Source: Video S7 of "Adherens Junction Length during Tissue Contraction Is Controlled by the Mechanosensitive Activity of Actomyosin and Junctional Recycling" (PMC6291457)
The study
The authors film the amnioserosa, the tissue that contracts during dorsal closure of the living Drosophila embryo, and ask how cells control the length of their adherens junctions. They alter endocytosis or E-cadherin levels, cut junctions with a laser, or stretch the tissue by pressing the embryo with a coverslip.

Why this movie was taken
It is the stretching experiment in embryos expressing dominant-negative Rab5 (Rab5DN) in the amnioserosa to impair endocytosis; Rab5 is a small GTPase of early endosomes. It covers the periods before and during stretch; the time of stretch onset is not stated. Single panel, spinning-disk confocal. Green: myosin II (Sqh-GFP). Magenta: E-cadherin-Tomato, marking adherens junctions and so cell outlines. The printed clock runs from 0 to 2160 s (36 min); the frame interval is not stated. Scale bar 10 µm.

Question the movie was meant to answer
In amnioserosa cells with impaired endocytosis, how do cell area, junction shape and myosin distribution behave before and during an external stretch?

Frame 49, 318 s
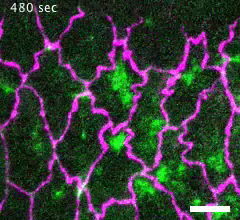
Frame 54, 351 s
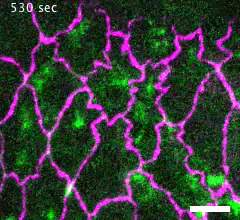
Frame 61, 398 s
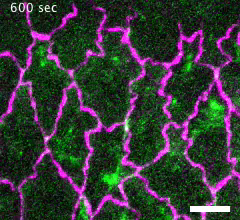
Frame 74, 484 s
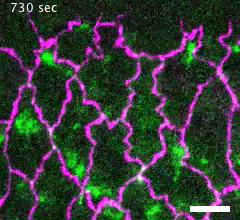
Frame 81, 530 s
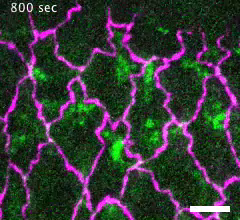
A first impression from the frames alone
Myosin II alternates between the two ends of one cell in a fairly regular rhythm. Seen in frames: this cell builds a focus at its upper end (480 s on the printed clock), then along its lower edge (550-600 s), again at its upper end (640-660 s), then in its lower corner (730-740 s), then in its upper half (780-830 s). Each switch takes roughly 70-90 s, so a full cycle takes about 160 s. The end holding myosin is usually the pinched one while the other end is relaxed. Established knowledge: amnioserosa cells pulse with medial actomyosin. Inference: this cell may behave less like one pulsing apex and more like two coupled oscillators in antiphase, for instance because one end depletes shared myosin or an activator, or because contraction of one end stretches and triggers the other. That would explain how one cell folds different borders in turn. It is one cell over about two cycles, so chance is possible.

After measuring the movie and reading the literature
Contractile myosin takes turns within single cells
In a tissue that contracts to close a fly embryo's back, clusters of the motor protein myosin tended to form away from where the previous one had formed in the same cell, and in one cell they switched ends about every 80 seconds for ten minutes.

What could not be tested comes first. The cause needs an activator sensor or ablation of one focus, and neither exists here. The wild-type focus-order test came out not significant (p=0.18, 18 pairs). Each condition is one embryo.

Amnioserosa cells contract in pulses as patches of myosin II gather on their apical surface. The first reader saw one Rab5DN cell build such a patch alternately at its two ends, and the frames agree. My first outline of this cell included part of the cell below and its focus, which blurred the rhythm. Once corrected, the peaks run upper, lower, upper and so on for nine events from 340 to 970 s, 60-90 s apart, with one minor upper peak out of order. The ends correlate at -0.55 (p=0.03), but the first 330 s show no alternation, and the cell was chosen for alternating.

Is it more than one cell's habit? The firmest result is about order. Foci following one another within 40-130 s lie farther apart than shuffled positions predict, even without the target cell (p=0.006): 7 of 9 testable baseline cells, 11 of 11 under stretch, and 8 of 10 with E-cadherin overexpression. Strict antiphase between ends is patchier. At baseline 7 of 10 cells are negative, 3 individually significant, and without the two strongest the mean is no longer significant (p=0.10). With E-cadherin overexpression all 10 are negative. Wild type gives 6 of 7, again leaning on two cells. Ends of different cells at the same distance are uncorrelated, so neighbours or embryo movement do not impose the pattern.

Each end narrows as its own myosin rises, but the other end does not enlarge. That argues against one end stretching and triggering the other. Equal antiphase oscillators should also halve the whole-cell period, yet whole-cell myosin and area share the ends' period. Most foci do not travel far, though one cell shows long sweeps. The simplest reading is that a spent patch cannot refire at once, so the next focus forms elsewhere. This is inference; a shared depletable pool predicts much the same.

The source paper describes foci flowing through the apex and whole-cell oscillation, and averages cells; I found no within-cell phase. The nearest paper I opened reports two actin foci alternating every 90 s in elongated abdominal larval cells. What remains new is the same kind of behaviour in amnioserosa. Blanchard 2010, a likely earlier description, was not available.

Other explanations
(1) Two coupled end-oscillators sharing myosin or an activator (the first reader's reading). FOR: 9 alternating peaks in the target cell; positive correlation near half a period, 7/10 baseline and 10/10 E-cadherin cells at 70 s, 7/7 wild type at 120-140 s; dim background also antiphase. AGAINST: whole-cell myosin and area have nearly the same period as the ends, whereas equal antiphase ends should halve it; absent in cells 8, 9, 17; dilution also dims background. About 20%. 
(2) One end stretches and so triggers the other. AGAINST: end areas do not oppose each other (+0.20 baseline, +0.31 stretched, +0.49 wild type, -0.04 E-cadherin) and the other end does not enlarge. About 5%. 
(3) One focus travelling from end to end. FOR: sweeps of about 14-17 um in cell 11; the paper says foci propagate. AGAINST: only 6-9% of components travel more than 0.4 of a cell length, though thresholding may cut long sweeps. About 15%. 
(4) Chance. The target cell alone is weak after selection; unlikely for focus order, p=0.006 without it. 
(5) Artefact. Neighbour foci WERE misassigned once, and correcting this strengthened the result; lower edges of other border cells were not corrected, but six mostly interior cells agree. Drift or tilt: other-cell correlation about 0; detrending choice does not matter. About 7%. 
(6) Specific to Rab5DN. AGAINST: also seen with E-cadherin overexpression.

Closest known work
PMC7132776 (passages opened; Drosophila abdominal larval epithelial cells, 2020) is nearest: migrating, elongated cells make two actin foci, each with a 180 s period, alternating about every 90 s. Same: two alternating sites in one apex and similar timing (target cell about 160 s per end, 60-90 s between). Differs: another tissue, both foci in the cell's back, actin marker for timing, linked to migration. Left as new: similar alternation in amnioserosa, and a focus-order test across cells. 
PMC4656187 (passages opened; amnioserosa): medial foci, 90-360 s periods, phase between neighbouring cells; no within-cell phase in what I read. 
PMC3997421 (passages opened; amnioserosa): some foci assemble in place, others flow; no alternation in what I read. 
PMC5783953 (search abstract only): theory of oscillation and travelling fronts. 
Blanchard et al. 2010 did not come up in the search and was not read; it may describe this.

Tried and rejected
All local maxima as foci: 30-60 events per cell and biased by spatial exclusion. Focus-mass correlation of halves: only -0.07 to -0.08. Rank-coordinate kymographs exaggerate sweeps; lab-frame ones used. First outline of the target cell rejected: it included part of the cell below. Stretch-and-trigger and neighbour-driven origin rejected. Claim that the effect is stronger in wild type than in Rab5DN dropped: wild-type bright-pixel r=-0.22 is like Rab5DN, and frame rate and embryo differ. Post-stretch outlines needed merging and are less certain.

